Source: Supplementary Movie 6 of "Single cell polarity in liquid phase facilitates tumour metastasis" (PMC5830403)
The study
The authors study how tumour cells are polarised, mainly when they are detached and in suspension, using ezrin (a protein that links the plasma membrane to actin) as a main marker. They also film ezrin in attached, detaching, dividing and migrating cells for comparison.

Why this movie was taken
It is a comparison case, with cells in contact with collagen rather than in suspension. Human A375 melanoma cells expressing ezrin-mCherry are filmed by widefield time-lapse with collagen I (the movie description says embedded in a matrix; the methods say grown on top of a thick layer). No drug treatment is mentioned. Three panels show the same field: left, brightfield (bf); middle, ezrin-mCherry in grey; right, the same ezrin signal in a blue/white/red colour scale, blue being low and red high. The clock runs from 00:00 to 04:55 over 60 frames, about 5 units per frame; its format is not stated but is probably hours:minutes. No scale bar is given.

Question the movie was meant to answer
How do cell shape and the distribution of ezrin within the cells behave over time, and are the two related?

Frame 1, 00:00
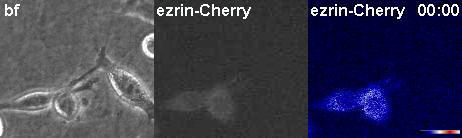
These A375 melanoma cells are attached to collagen I and stretched along it, and their ezrin is spread through the cell body rather than gathered at one pole. Ezrin switches between a folded form in the cytosol and an open form, favoured by PIP2 binding and phosphorylation, that ties the plasma membrane to cortical actin. Where open ezrin accumulates, the cortex is usually more firmly attached to the membrane. On collagen, integrin adhesions and actin-driven protrusion can pull cells into spindles, so shape and ezrin might be set together or separately; the movie tests which.

Two neighbouring cells express detectable ezrin-mCherry: a tapered spindle and a more compact, rounded cell touching its end. A long thin process runs from this pair toward a third spindle, which shows no signal above background and so probably expresses little or no reporter; beside it, the compact cell holds out a shorter protrusion of its own. The rounded cell is brighter, but in widefield a thicker cell collects more light, so this need not mean more ezrin at its membrane. Both cells sit low on the scale without a convincing cap, and the fine speckle is probably noise. Ezrin is only faint in the process, as expected for so little volume. Whether the rounded cell is retracting, spreading or dividing cannot be told yet.

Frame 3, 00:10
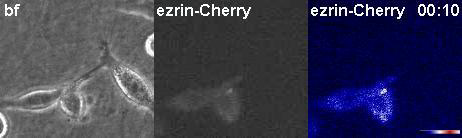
The compact cell is pulling in a short protrusion, and its ezrin is briefly concentrated in the part being withdrawn. By 00:05 the protrusion has shortened, and a compact ezrin-mCherry patch sits at its tip. By 00:10 it has nearly merged with the cell body and the patch has moved to that side of the body, while the long process persists with only faint ezrin.

Retraction is probably driven by actomyosin contraction once adhesions at the tip weaken. Ezrin may bind the gathering cortex and secure the membrane to it, but crumpled membrane and a thicker, shortened tip would also raise the widefield signal. The patch outshines even the cell body, so thickness alone is a less likely explanation.

The compact cell's opposite end is slightly brighter at 00:10, too little to call a second pole. The spindle neighbour keeps its shape and its diffuse, low ezrin.

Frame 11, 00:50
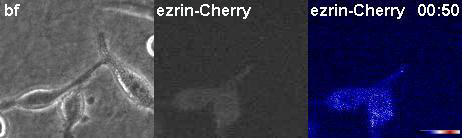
The compact cell has reversed its front: after withdrawing its short protrusion, it now extends a new one from the opposite end. The retraction-side ezrin patch broadens by 00:15 and is almost gone by 00:25. The new protrusion is clear at 00:30 and lengthens by 00:50, stretching the cell body. Actin assembly and fresh collagen adhesions probably drive this. Ezrin extends into the protrusion's base, only slightly brighter than the body, so outgrowth begins without a lasting ezrin cap. The earlier patch therefore looks like a short-lived product of retraction, not a stable pole.

The long process now appears continuous with the spindle cell, so it probably belongs to that cell, not to the pair generally. Its ezrin-positive stretch reaches farther toward the third cell, suggesting that cytoplasm and membrane are extending into it. A bright spot there at 00:35 is absent both at 00:30 and at 00:40, perhaps a transient membrane fold or local thickening. The third cell also lengthens a process, still without detectable reporter.

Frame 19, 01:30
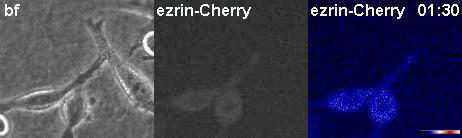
The compact cell keeps its new protrusion while its ezrin gathers there only briefly, so ezrin localisation changes faster than overall cell shape. At 00:55 an ezrin-mCherry focus brightens where the protrusion leaves the cell body. It has gone by 01:05, yet the protrusion persists through 01:30 and the body's signal is again diffuse. This weakens my earlier link between such patches and retraction alone: they can also form in a protrusion that is maintained. Local membrane folding, thickening or short-lived cortical binding could each explain them. From about 01:10 the cell also appears to taper at its other end, against the spindle's process, so it is becoming drawn out at both ends while its ezrin stays even.

The spindle cell's long process shows a similar pulse near its far end at 01:05–01:10, lost by 01:15. Ezrin then reaches about as far as the contact with the third cell by 01:30, and the process looks thicker in places, so cytoplasm and membrane have probably moved into it. The third cell extends its own process further, and the tip forks, probably as competing actin-driven protrusions explore the collagen. Its ezrin remains undetectable, so that branching cannot be related to ezrin here.

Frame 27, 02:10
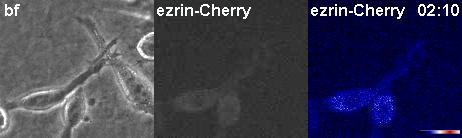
The spindle cell pushes its long process past the third cell instead of stopping at the contact. Its tip seems held at the crossing until about 01:50, then small extensions appear on the far side by 01:55. By 02:10 one has become a clear leading process. Actin assembly and fresh grip on collagen probably drive this. Many cells retract when they meet a neighbour (contact inhibition of locomotion), but no such withdrawal is seen here; whether the process passes over or under the third cell cannot be told.

Ezrin-mCherry follows the process across the contact yet stays faint, without a lasting cap at the tip. This supports outgrowth without stable ezrin polarity, although a small cortical pool could be missed in so thin a structure.

The third cell's forked tip resolves toward one longer branch, suggesting that one protrusion has won. The compact cell becomes slimmer and keeps its protrusion, while its ezrin remains spread through the body.

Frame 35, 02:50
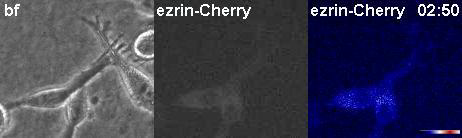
The spindle cell has gone from one leading protrusion to several competing ones. Beyond the crossing, its leading process does not keep advancing: its tip is already splitting by 02:15, and by 02:50 it ends in several short fingers. From about 02:40 a further, lacy-tipped branch sprouts alongside the third cell's arm. It carries faint ezrin by 02:50, whereas the third cell's body still shows none, so it is probably another branch of the spindle. The third cell re-extends a short second spike, so neither of its branches has fully won. Actin assembly probably continues at several sites, with none yet gripping the collagen firmly enough to dominate.

In the compact cell, ezrin-mCherry fades from the protruding half of the body while the end touching the spindle cell holds its level, gradually from about 02:15; by 02:50 that end is about twice as bright. This bias lies opposite the protrusion and outlasts the earlier pulses. It could be a weak rear accumulation, but the cell is also slimming, and widefield adds signal where the neighbours overlap or a body is thicker. The spindle's ezrin stays strongest behind a dimmer mid-body region, possibly its nucleus, and faint in the branching process. Neither cell has a sharp cap.

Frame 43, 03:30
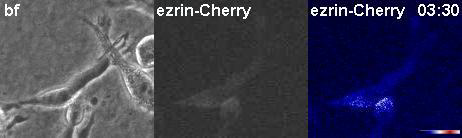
The compact cell is drawing its body into a shorter, rounder form against the spindle, and its ezrin bias at that end sharpens. Its cell body shrinks to a small mound while one slender process remains on the protruding side; a second process that appears beside it by 03:30 belongs to another, unlabelled cell moving in. Ezrin-mCherry builds along the side facing the spindle, reaches its strongest bias at about 03:20 and is still strong at 03:30; the straight lower edge is a compression artefact. Actomyosin contraction is probably pulling the rear forward or rounding the cell, gathering cortex to which ezrin binds. The bias has now lasted longer than the early pulses, but rounding also thickens the cell, so a true rear pole is not established.

The spindle's ezrin behind its mid-body strengthens until about 03:15, then fades. Meanwhile its body shifts slowly forward: the tail narrows to a thread, still anchored, and the process thickens toward the crossing, probably as cytoplasm flows into it. The ezrin-positive branch alongside the third cell's arm lengthens and thickens, whereas the fingers pointing toward the round neighbour keep remodelling without clear net advance. Ezrin is faint in all of these and undetectable in the third cell's body.

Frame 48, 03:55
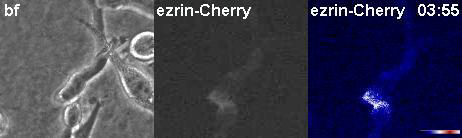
The spindle cell releases its rear, and its ezrin gathers at the newly rounded end. Its long trailing tail is still anchored at 03:45, but by 03:50 it has collapsed to a short point, and by 03:55 to a blunt end. After the slow thinning of the tail, this abrupt recoil suggests that its adhesions to collagen gave way under actomyosin tension.

Ezrin-mCherry rises slightly at the rear by 03:50, then sharply by 03:55, so most of the accumulation accompanies or follows retraction rather than preceding it. Shortening probably gathers cortex and surplus membrane there, and ezrin may bind them together. Rounding thickens the rear too, but the signal favours its edge and the compact cell's contact, so thickness may not explain it all. Widefield cannot divide that band between the two cells.

The compact cell stays a small mound. Ezrin in the branch alongside the third cell's arm now runs almost unbroken from the spindle's process through the crossing, which strengthens the view that this branch is the spindle's.

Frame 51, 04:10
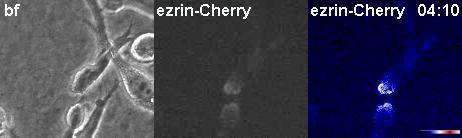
The spindle cell moves away from the compact cell, showing that the shared ezrin band belonged to both. A gap begins to separate their signals at 04:00 and is clear by 04:05. Each cell keeps ezrin-mCherry on its facing edge, so overlap alone did not create the band.

The spindle's rear continues forward as its body shortens and rounds. Its ezrin peaks as a crescent on the trailing edge at 04:00, at more than double the level before the tail let go, stays strong at 04:05, then dims and spreads partly around the rounded rear by 04:10. The two cells' total signal has meanwhile fallen by about 40% since the start, through bleaching or loss from view, so the cap more likely reflects relocation than extra ezrin. Signal favouring the edge over the thicker interior argues for cortical enrichment. Actomyosin contraction and rearward cortical flow probably gather membrane and actin there, with ezrin linking them. In other migrating cells, PIP2 at the rear activates ezrin-family proteins that promote RhoA-driven retraction (PMC6744547), so the cap could help drive movement as well as result from it.

Beyond the crossing, the spindle extends a branch toward the round neighbour, carrying only faint ezrin. The cell is now polarised: protruding in front, ezrin-rich behind. The compact cell remains rounded, with a weaker cap.

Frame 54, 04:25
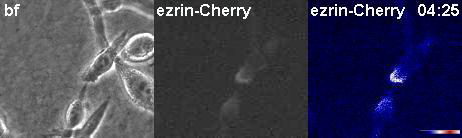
The two cells now diverge: the spindle cell keeps its ezrin-rich rear as it crawls forward, while the compact cell loses its cap as it elongates. In the spindle, the rear signal looks patchier at 04:15 and forms a clear trailing crescent again at 04:20–04:25, but its total changes little, so the pole is being maintained rather than lost and rebuilt. Meanwhile the rear loses its rounded, bright-haloed outline and becomes ragged and probably flatter, so thickness is a poor explanation for the crescent. Continued contraction and rearward cortical flow probably hold ezrin there. The body, with its likely nucleus, reaches the crossing, and the leading branch thickens by 04:20 with only faint ezrin.

The compact cell tapers toward the departing spindle, joined to its rear by a thin strand, clear from 04:20 and faintly ezrin-positive by 04:25. This may be a new protrusion or a tether drawn out by separation. The bright signal on its facing edge drops by over a third between 04:15 and 04:20, just as the strand appears, and ezrin spreads into the body, linking cap loss with the change from round to elongated.

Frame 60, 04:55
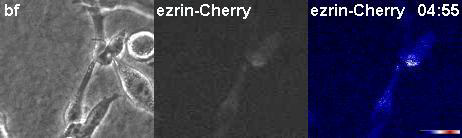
The spindle cell keeps an ezrin-rich rear while crawling through the crossing, and the compact cell finishes changing from round to elongated, with its ezrin spread out. The spindle's crescent persists to 04:40, breaks into a band about a third dimmer at 04:45, then regathers into a smaller trailing cap by 04:55, so the pole is probably replenished by continuing cortical flow rather than fixed. The dimming coincides with an unlabelled cell's process reaching the spindle's rear, which may be chance. Ahead of the cap, the front broadens and its ezrin rises, but stays far weaker. The branch alongside the third cell's arm stays behind as the body follows the other one, leaving its ownership uncertain.

The compact cell's strand lengthens and thickens as the spindle leaves, favouring a true protrusion over a passive tether, although its tip remains at the spindle's rear. Its body signal weakens and extends along the process; a small ezrin focus remains near the tip.

Below, the unlabelled cell loses its long tail by 04:50 and withdraws the process from the spindle by 04:55. The neighbour near the spindle's front, bright-edged and poorly spread throughout, becomes rounder.

Overall, elongated cells show diffuse or transient ezrin, whereas rear retraction and rounding accompany stronger polarity. Shape and ezrin are thus linked here, but two reporter-positive cells cannot show which drives which.

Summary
These A375 cells grip collagen and reshape by protruding and retracting, probably through actin assembly and actomyosin contraction; ezrin can link membrane to the underlying cortex. From 00:00 to about 02:10, the two ezrin-mCherry-positive cells kept mostly diffuse ezrin with brief local patches. The compact cell withdrew one protrusion by 00:10 and began another from its opposite end by 00:30, while the spindle extended its process past an unlabelled neighbour by 02:10. From about 02:15, ezrin favoured the compact cell's end touching the spindle, most strongly at about 03:20 as its body shortened. The spindle's tail thinned, then collapsed between 03:45 and 03:55, and ezrin rose sharply at its rear. The cells separated by 04:05, each with ezrin on its facing edge. The spindle then crawled forward with its trailing cap nearly constant to 04:40, dimmer at 04:45 and regathered by 04:55. The compact cell elongated from 04:15 and its cap largely dispersed. Contraction and rearward cortical flow probably concentrated ezrin, but neither was measured.

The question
Partly answered. Ezrin distribution and shape both change over time and are related: stretched cells have mainly diffuse ezrin (00:00, 01:30), while shortened or rounded cells have polarised ezrin (03:55–04:10). The compact cell shows both directions, gaining a cap as it shortens and losing it as it elongates (04:15–04:55). This fits cells switching between an elongated, mesenchymal form and a rounder, amoeboid one; rounded-amoeboid cancer cells are known to carry an ezrin-rich, uropod-like rear (PMC5423224). The switch looks incomplete here, because the spindle still leads with a drawn-out process. The link is not strict: brief patches form without lasting rounding (00:55), the compact cell's bias begins while it is slimming (02:15–02:50), and the spindle keeps a rear cap while its rear looks flatter (04:25). The total signal fell by about 40% by 04:00, so the caps probably reflect relocation, not more ezrin. Two reporter-positive cells, uncorrected for thickness, cannot show cause, and retraction or migration may matter more than roundness itself.

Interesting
First, the spindle's strongest ezrin rise accompanies or follows tail release (03:45–03:55), suggesting that detachment gathers cortex into a rear pole. In the study's movie of a detaching SkMel2 cell, a bright ezrin spot likewise appears on the side still holding retraction fibres. I am moderately sure of the order, given five-unit sampling. Laser-cutting the tail during fast imaging, with and without myosin inhibition and alongside a membrane marker, would test this.

Second, both cells carry ezrin on their facing edges before and just after separating (04:00–04:10). Contact might orient both poles, or both rears might coincidentally meet there. The pattern is clear, but its cause is uncertain. Confocal imaging of many touching and isolated cells, with differently tagged ezrin, would help.

Third, the compact cell's former ezrin-rich edge sends a process after the departing spindle (04:20–04:55). It could mark a switch from rear to front, or a pulled tether that later fills with cytoplasm, since its tip stays at the spindle's rear. Its thickening makes protrusion more likely, with moderate confidence. Imaging actin and adhesions, then cutting the strand, would distinguish these possibilities.

